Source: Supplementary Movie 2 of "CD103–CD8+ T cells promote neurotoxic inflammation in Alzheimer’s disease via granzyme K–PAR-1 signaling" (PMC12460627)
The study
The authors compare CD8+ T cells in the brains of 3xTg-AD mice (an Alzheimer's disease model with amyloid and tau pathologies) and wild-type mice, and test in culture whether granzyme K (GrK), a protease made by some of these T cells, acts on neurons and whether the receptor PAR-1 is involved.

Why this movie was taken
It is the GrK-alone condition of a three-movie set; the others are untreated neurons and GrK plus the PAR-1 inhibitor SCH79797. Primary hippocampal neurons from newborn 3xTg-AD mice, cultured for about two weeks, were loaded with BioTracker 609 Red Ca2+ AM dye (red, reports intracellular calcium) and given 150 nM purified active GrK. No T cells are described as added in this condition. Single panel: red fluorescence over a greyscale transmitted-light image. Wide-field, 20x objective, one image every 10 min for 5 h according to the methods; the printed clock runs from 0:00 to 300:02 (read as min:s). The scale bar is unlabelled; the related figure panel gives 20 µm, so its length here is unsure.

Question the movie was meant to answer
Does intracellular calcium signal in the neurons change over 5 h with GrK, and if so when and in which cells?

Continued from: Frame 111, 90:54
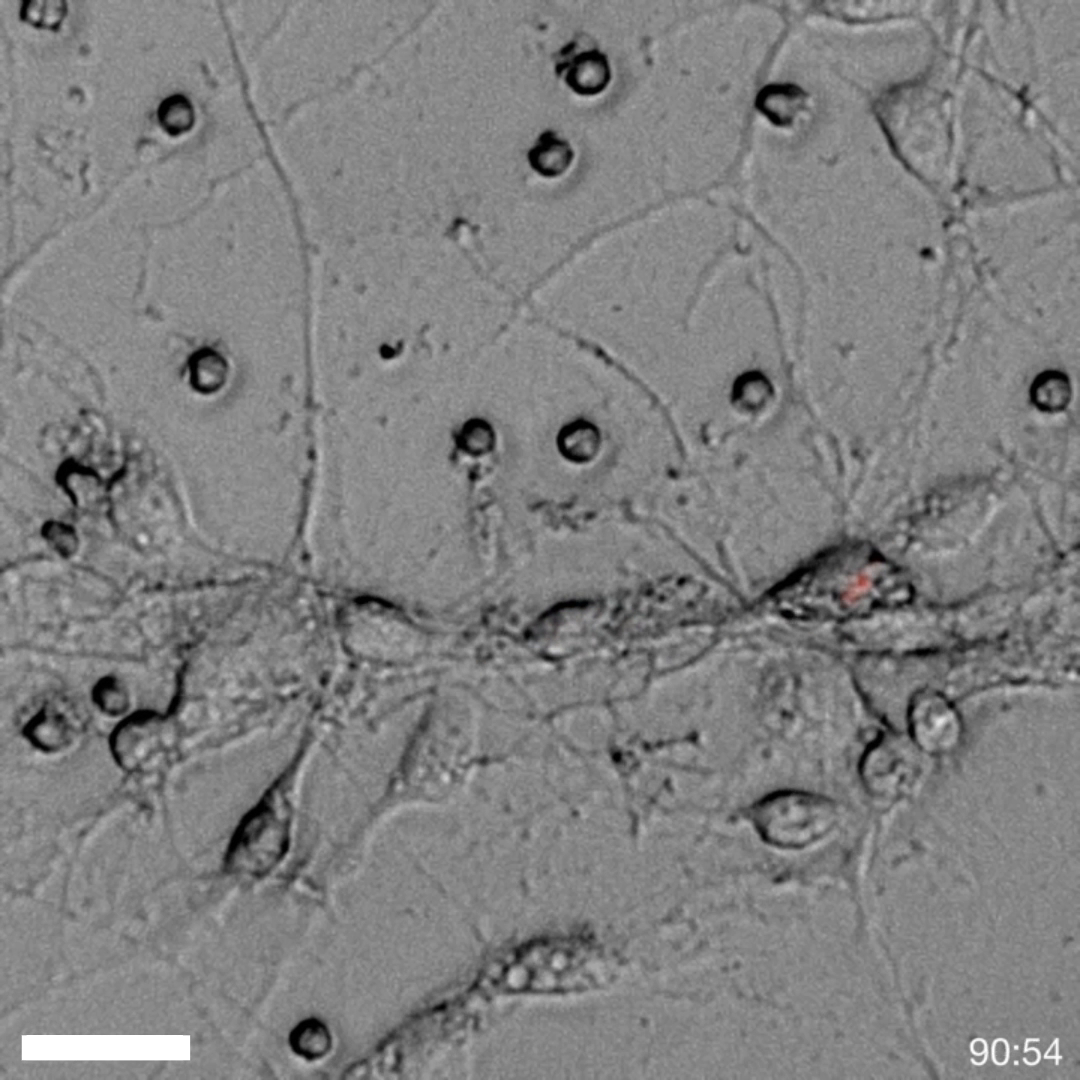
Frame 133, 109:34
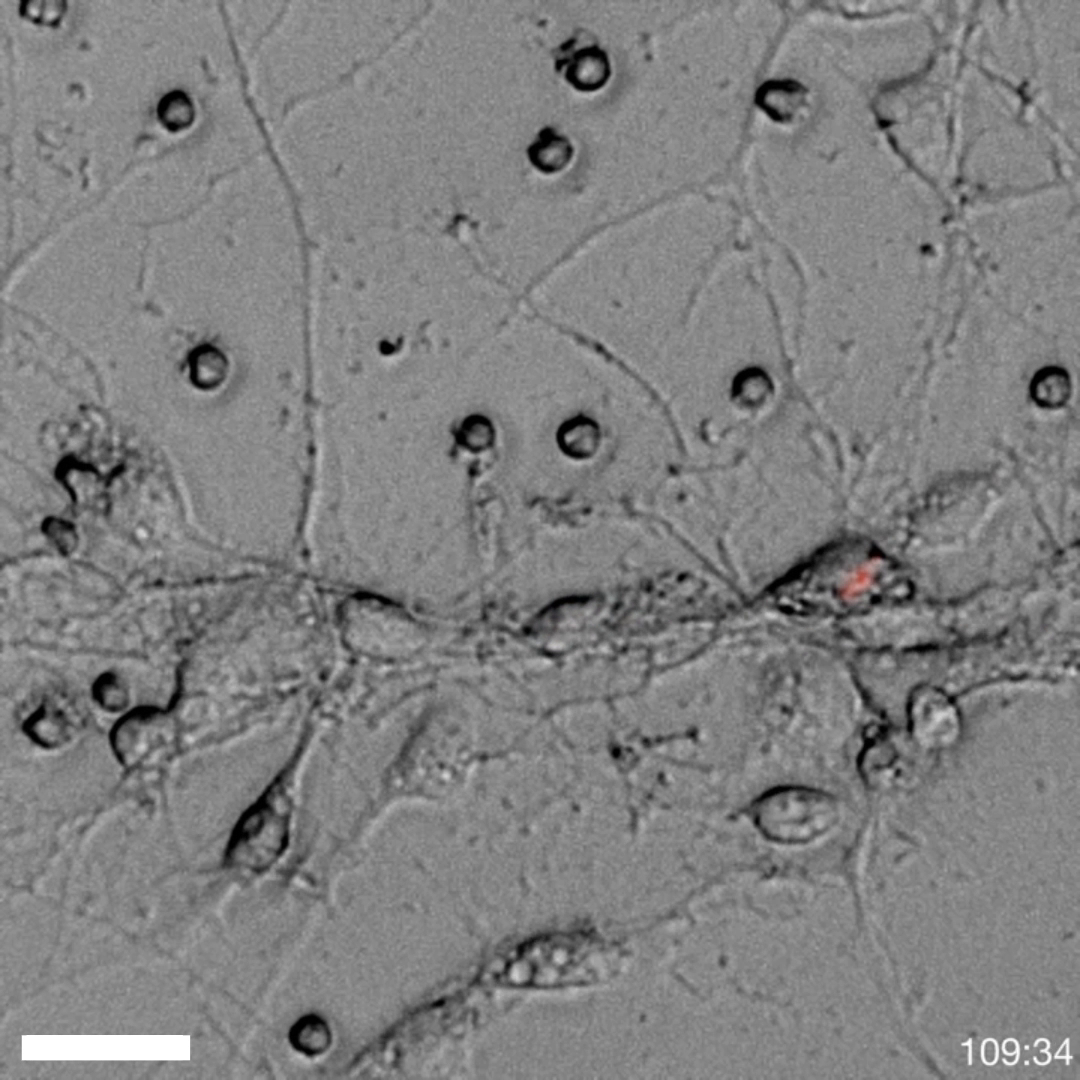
The wedge-shaped cell gains more calcium-dye signal: its streak grows brighter and larger by about 101 min, then holds. It stays in the same part of the soma, so the upswing fits a fluctuating organelle store better than failing cytosolic calcium control. The oval soma stays below threshold, with no sign of a second transient.

A clearer change is structural. One of the two rounded cells just below the bundle, which lies on a process, forms a dark knob at its upper edge and becomes smaller, darker and more irregular by about 101 min, while its neighbour stays round. It probably contracts its actomyosin cortex, blebs or loses volume, possibly early degeneration, yet shows no calcium signal above threshold; a brief rise could have been missed.

Elsewhere, a fine neurite above the bundle shows a thin side branch near its end by about 101 min, so neurites can still remodel. After 110 min of granzyme K, there is still no sustained network-wide calcium rise.

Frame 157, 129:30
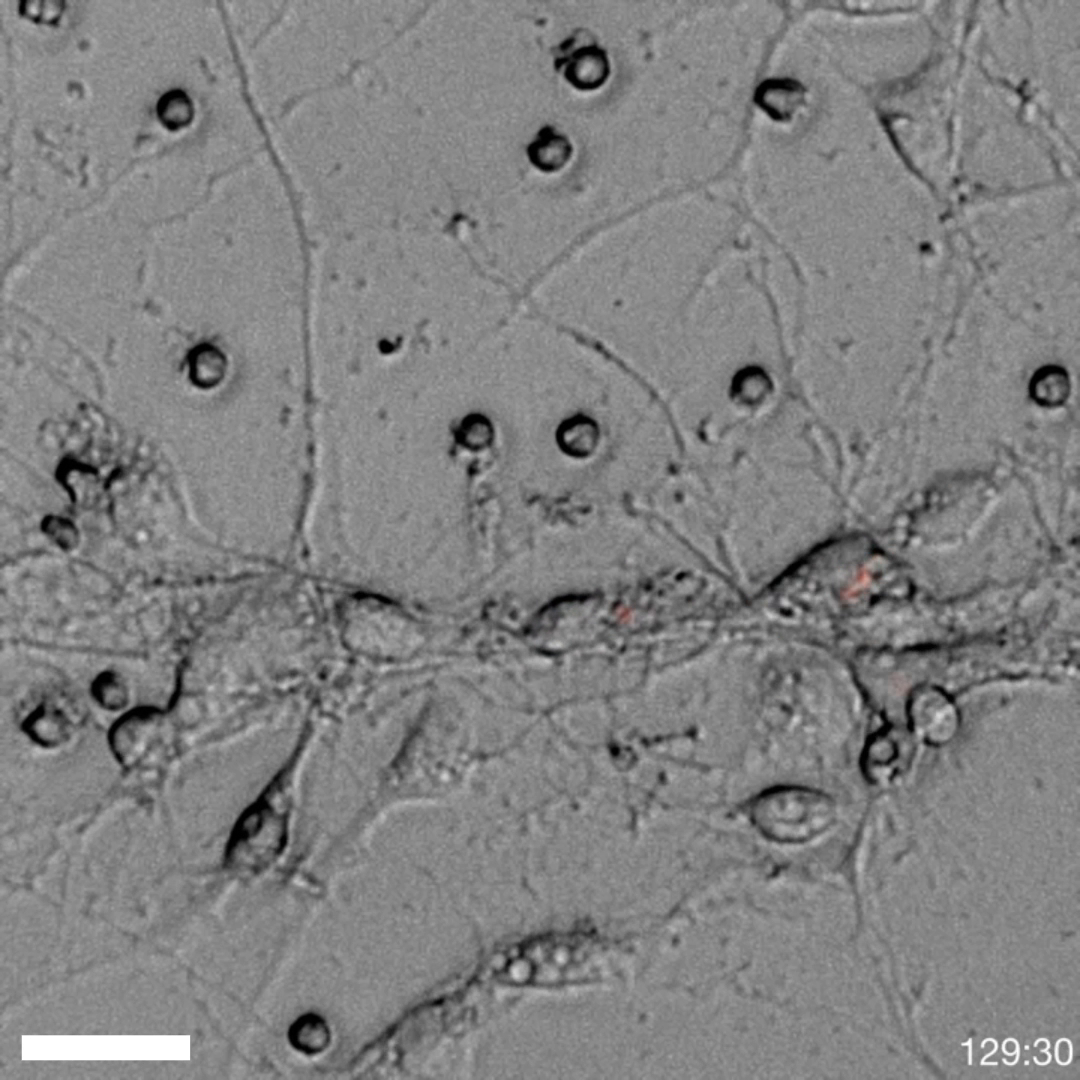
Small, local calcium-dye signals now appear beyond the wedge-shaped cell, without a cell-wide rise. A granular cell beside its tapering end, on the bundle, shows a bare trace by 111 min that steps up to a small spot by 121 min and holds. An even fainter spot appears by then beside the rounded cells below the bundle. Each could be calcium in a local store or dye concentrated in an organelle; neither shows failing cytosolic control.

The wedge-shaped cell strengthens its streak until about 119 min, then drops to a thinner, weaker one by 121 min. Its texture and the new spots change at the same step, so refocusing may contribute to all three.

The contracting rounded cell below the bundle continues to condense: by 121 min it is compact and thickly dark-rimmed around one clear, round body, possibly a vacuole or its nucleus. This fits continuing shrinkage rather than recovery, still without signal. The side branch on the fine neurite above the bundle becomes fainter but can still be traced. Other neurons stay below threshold after 130 min of granzyme K.

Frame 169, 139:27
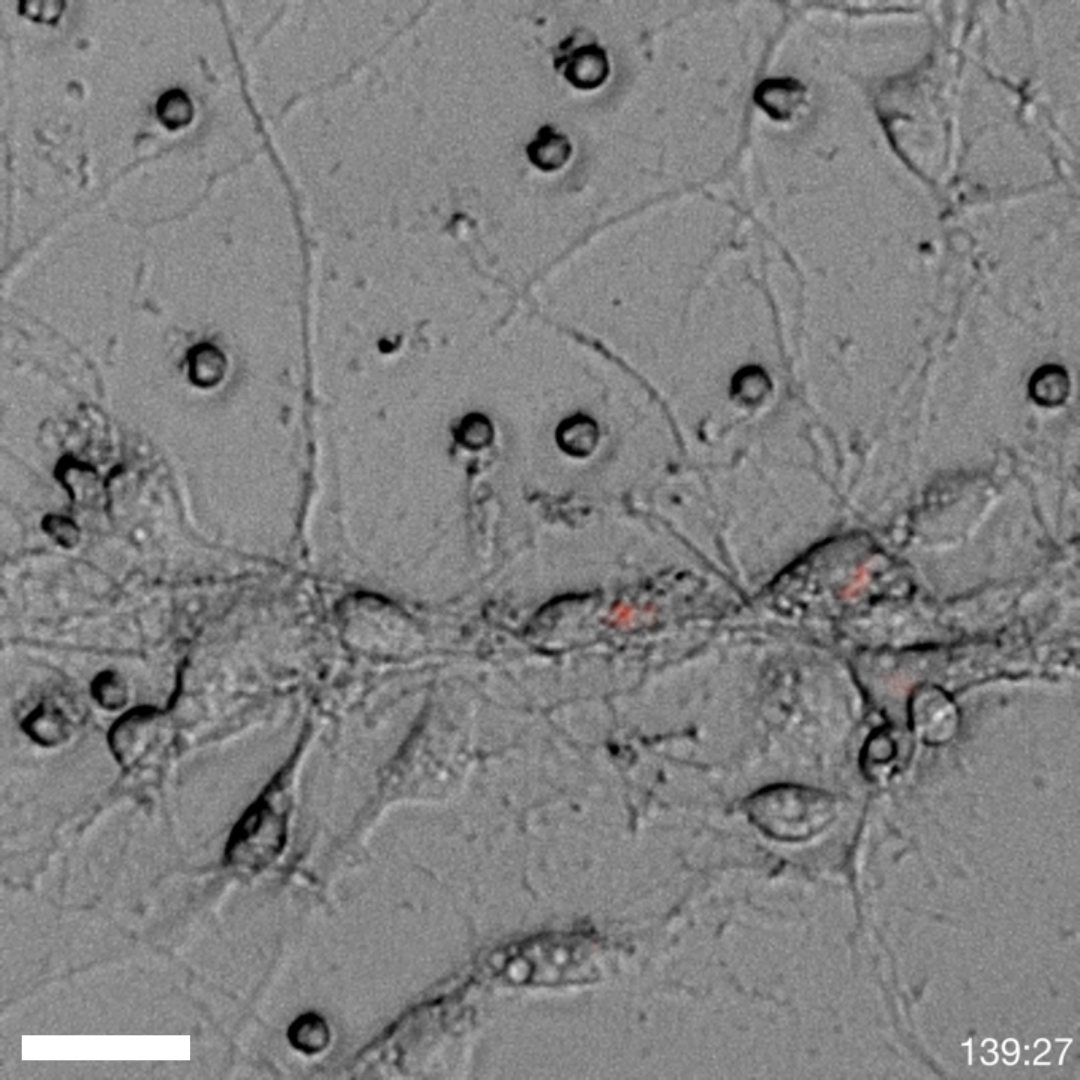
The granular cell on the bundle, beside the wedge-shaped cell's tapering end, is now building a stronger calcium-dye signal. Its small spot steps up by 130:44 into a brighter cluster with a fainter extension beside it, then holds to 139:27. The cluster fills only part of the soma, so calcium may be rising in crowded ER or mitochondria, or dye may be gathering there; nothing yet shows the cytosol-wide rise seen earlier in the oval soma.

The wedge-shaped cell's streak changes little at the same step, so a field-wide brightness change is unlikely, although local focus could still contribute. The faint signal beside the rounded cells spreads slightly, and a bare trace appears at one end of the vacuole-filled cell far below the bundle, too weak to interpret.

More cells thus show local signal after 140 min of granzyme K, perhaps the start of wider calcium stress or simply slow dye compartmentalisation. Most neurons remain below threshold, with continuous main neurites.

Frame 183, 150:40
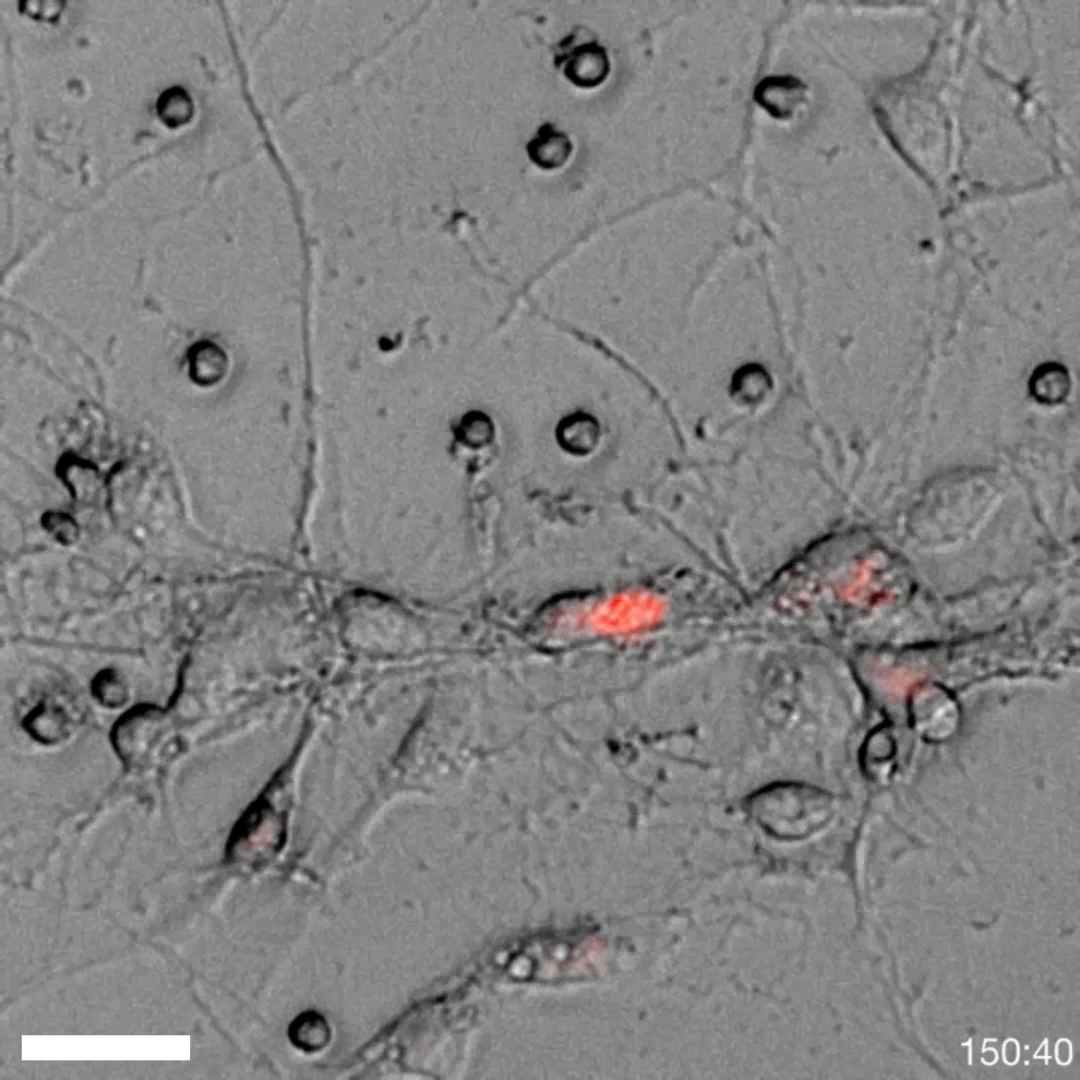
Calcium signal is now rising in several separate cells, the broadest response so far after 150 min of granzyme K. The granular cell on the bundle leads: its cluster enlarges by 140:42, then brightens strongly by 150:40. Signal also re-enters the adjoining oval soma, faintly at the first step and more clearly at the second. That soma had cleared an earlier rise, so it is loading again; with no clear boundary between the two, they may be touching cells or two parts of one elongated cell. The spread makes a purely local store or trapped dye less likely, and suggests calcium is entering or leaving stores faster than pumps can clear it.

The wedge-shaped cell adds patches among its vesicle-like structures. The vacuole-filled cell strengthens the signal at one end, and the teardrop-shaped neuron gains its first clear patch. Beside the rounded cells the signal becomes more diffuse, probably cytosol of an adjoining cell or process.

Direct PAR calcium responses are usually measured within minutes (PMC9321427), so a delay of over two hours suggests something slower or indirect; dye accumulation and light stress also fit. Many cells stay below threshold, arguing against a uniform brightness change. Main neurites remain continuous.

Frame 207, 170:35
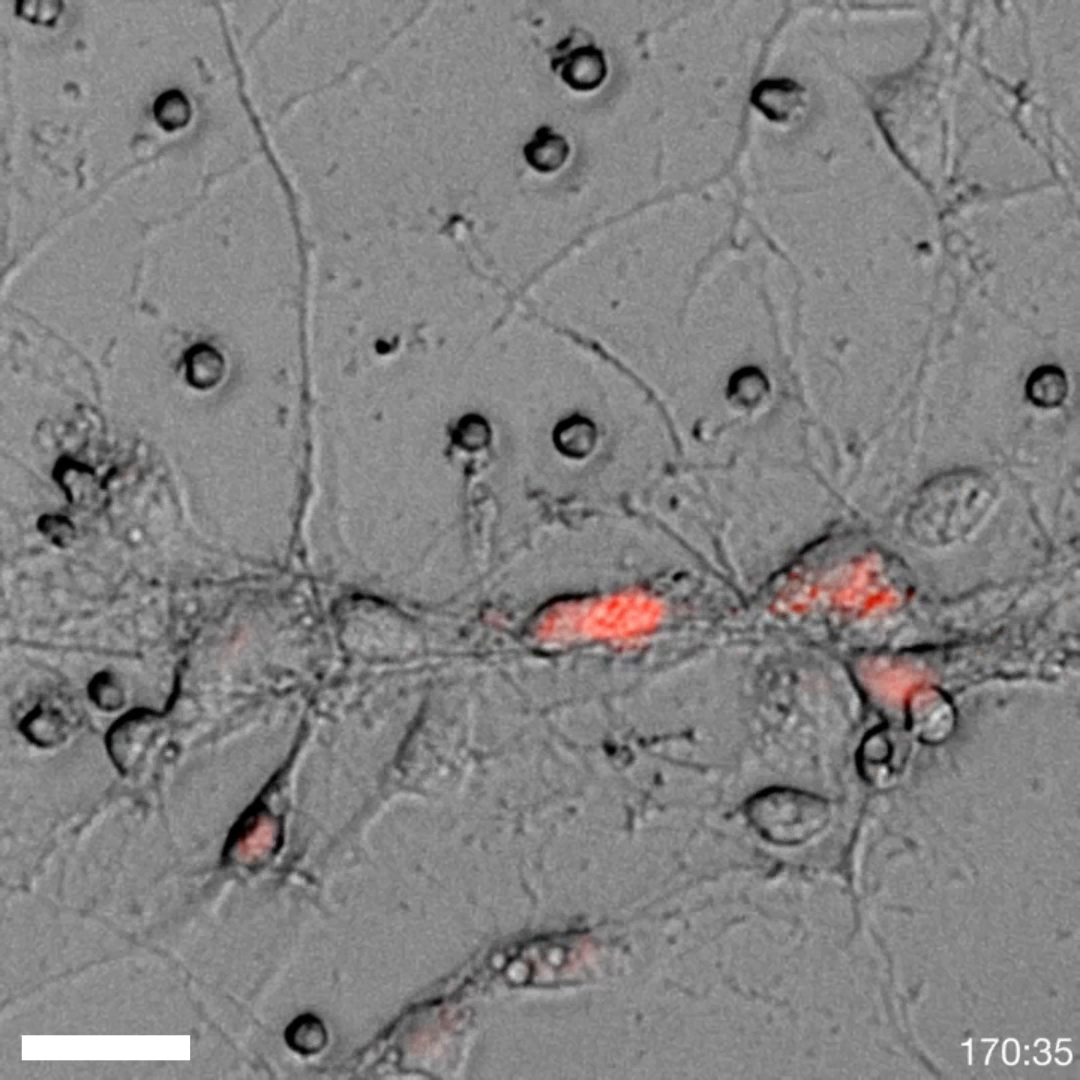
Calcium-dye signal keeps rising and recruiting cells. The granular cell on the bundle stays bright, and signal fills more of the adjoining oval soma at each sample, roughly doubling by 160:37 and rising again by 170:35, with a faint spot beyond its end. The oval soma's first rise had cleared within about 20 min; this second one has not, so entry or store release is probably outpacing removal. The wedge-shaped cell steps up by 160:37 as its patches spread among its vesicles; a single fixed deposit of trapped dye no longer explains it, though signal in many organelles could.

The patch beside the rounded cells and the teardrop-shaped neuron strengthen at both steps. The cell adjoining the vacuole-filled one gains a diffuse patch, a large cell on the bundle shows a bare trace, and the vacuole-filled cell itself dims at 170:35, so not every response runs one way.

The broad, flat cell above the wedge-shaped cell begins to draw in its edges, still unlabelled; its cortex is probably contracting. This staggered picture fits slow, cell-by-cell calcium dysregulation, perhaps through PAR-1, but progressive dye uptake or light stress remains possible. Main neurites remain continuous.

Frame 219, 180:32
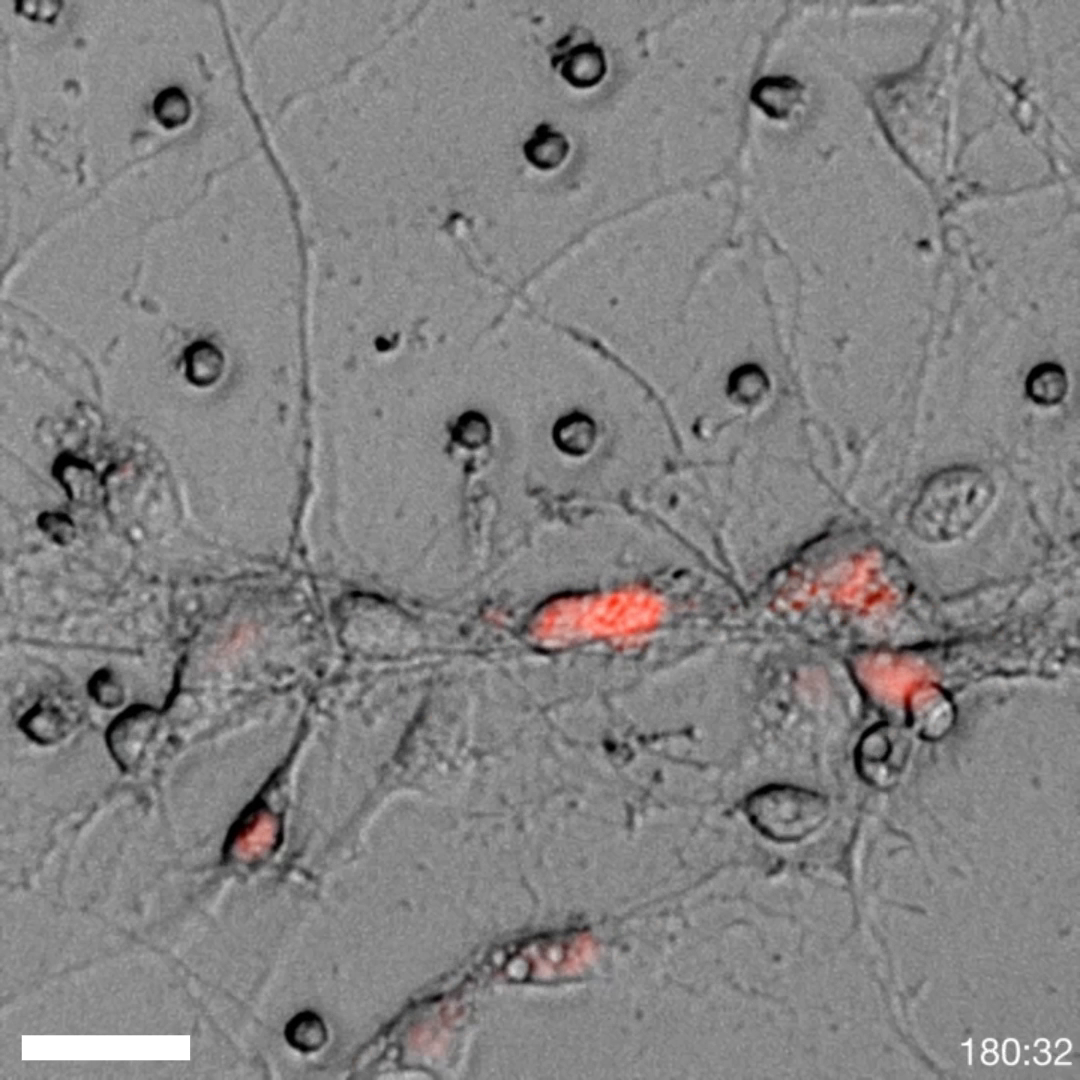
More cells are losing low resting calcium. Most of the change arrives as one step by 180:32: the vacuole-filled cell brightens around its vacuoles, its neighbour and the large cell on the bundle strengthen, and a large granular cell just below the bundle gains a diffuse patch from a bare trace. A tiny spot also appears in the granular cell mass at the far end of the bundle. Vacuoles remain unlabelled, so the signal probably lies in surrounding cytosol or crowded organelles.

The granular cell on the bundle is near a plateau, but the adjoining oval soma still climbs, by about a third at this step. Calcium entry and removal may have balanced in the first, though display saturation could hide a further rise. The teardrop-shaped neuron and the patch beside the rounded bodies also strengthen.

The broad, flat cell above the wedge-shaped cell keeps rounding: its flat margins are mostly gone and a thicker rim surrounds vesicle-like contents, with almost no dye signal. It may be detaching or contracting, so shape loss can precede detectable calcium change. Main neurites stay continuous after 180 min of granzyme K.

